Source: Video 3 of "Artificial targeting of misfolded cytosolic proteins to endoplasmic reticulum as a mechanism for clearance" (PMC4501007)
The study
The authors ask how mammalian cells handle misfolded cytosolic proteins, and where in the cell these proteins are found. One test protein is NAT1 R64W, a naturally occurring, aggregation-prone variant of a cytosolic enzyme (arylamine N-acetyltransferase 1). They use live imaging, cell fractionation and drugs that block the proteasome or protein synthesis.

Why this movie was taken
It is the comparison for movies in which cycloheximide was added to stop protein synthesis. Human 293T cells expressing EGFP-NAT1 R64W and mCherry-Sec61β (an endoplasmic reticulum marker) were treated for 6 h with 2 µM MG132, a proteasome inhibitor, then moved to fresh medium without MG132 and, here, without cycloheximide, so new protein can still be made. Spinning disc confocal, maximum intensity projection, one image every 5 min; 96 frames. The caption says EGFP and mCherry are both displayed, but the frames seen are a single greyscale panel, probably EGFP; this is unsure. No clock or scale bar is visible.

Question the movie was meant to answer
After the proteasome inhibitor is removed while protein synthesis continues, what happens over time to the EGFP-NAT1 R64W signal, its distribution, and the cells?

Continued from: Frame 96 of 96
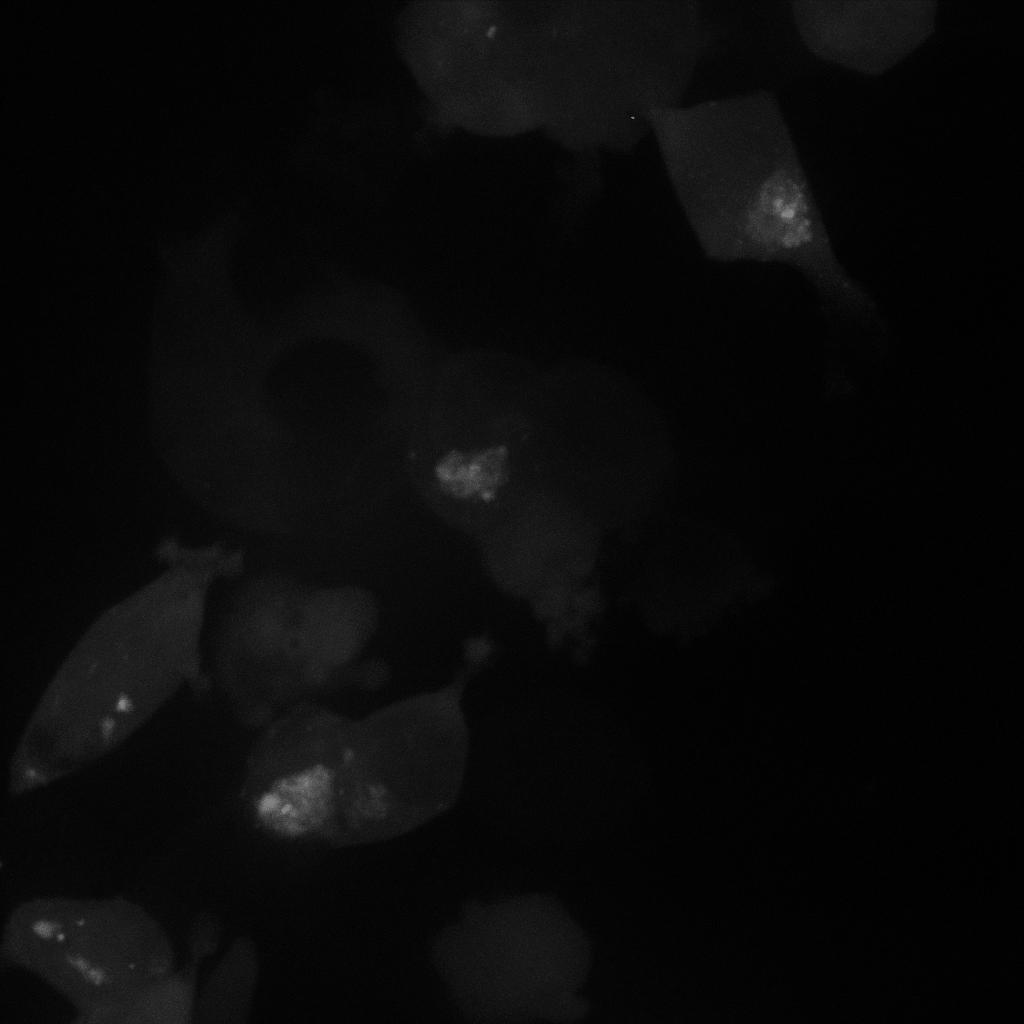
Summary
293T cells balance synthesis of misfolding NAT1 R64W against chaperone rescue, aggregation and proteasomal degradation. MG132 blocks degradation; washing it out should let degradation recover while ribosomes keep supplying protein. At the start, cells hold a diffuse haze, probably soluble protein, and scattered granules and clusters, probably aggregates. Over about 4 h (frames 1–48), several cells gather granules into larger, compact deposits, by microtubule transport, collision or cell contraction, although the branched deposit later sheds pieces. A dim cell below the central cells builds a large cluster from barely visible granules; its signal rises about tenfold from frame 13 to frame 86, then dips slightly. From about 4.2 h, cells retract, round up and bleb; at about 4.7 h one loses its large deposit from view, and part of it returns from 5.2 to 5.6 h (frames 63–68) before fading. Some blebs are withdrawn, but rounding and blebbing continue. One cell probably enters mitosis at about 6.7 h (frames 81–82). At 7.9 h the large cluster, the upper-right cluster, the column and haze all remain.

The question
With synthesis allowed, NAT1 R64W persists for 7.9 h and increases in several cells. Total signal in the field rises by about half, partly because cells move in, and by about 30% outside the margin where they enter. The upper-right cell's haze and granules also rise, and the spot cell's haze nearly doubles before it dims in the last ten minutes; cell rounding may account for part of this. The column instead loses about a third of its projected signal after frame 63, so deposits differ. In the companion EGFP movie with cycloheximide, visible aggregates fall almost to nothing by 6.7 h and haze falls by roughly 40%. Aggregates can therefore be cleared after washout, and continuing synthesis is the likely reason they remain here. These are different fields, and bleaching and depth are uncontrolled, so neither rate can be calculated. The greyscale panel matches the companion EGFP movie, and ER association cannot be judged here.

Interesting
First, clusters compact yet keep distinct granules, and the large one brightens after about 4.8 h without spreading (frames 58–86). New protein may be filling a fixed deposit. Aggresomes of another protein extend arms but stay internally cohesive (PMC1090566), whereas the branched deposit here sheds fragments. FRAP and photoconvertible NAT1 R64W would separate old from new protein; nocodazole would test transport.

Second, several cells begin blebbing after about 4 h and some withdraw their blebs. This could be reversible proteotoxic stress, early apoptosis or light damage. Cells in the cycloheximide movie do not visibly round and bleb this way, but they also lose their aggregates and make no new protein. Caspase and membrane-integrity reporters, a ROCK inhibitor, and untreated cells under identical illumination would separate these.

Third, the bottom cell's nuclear shadow vanishes within five minutes (frames 81–82); it rounds, later shows a faint dark bar (frame 93), and blebs (frame 95). Cells released from MG132 may be resuming mitosis. The shadow's loss is clear; the bar is weak and no division is seen. A histone marker would test this.

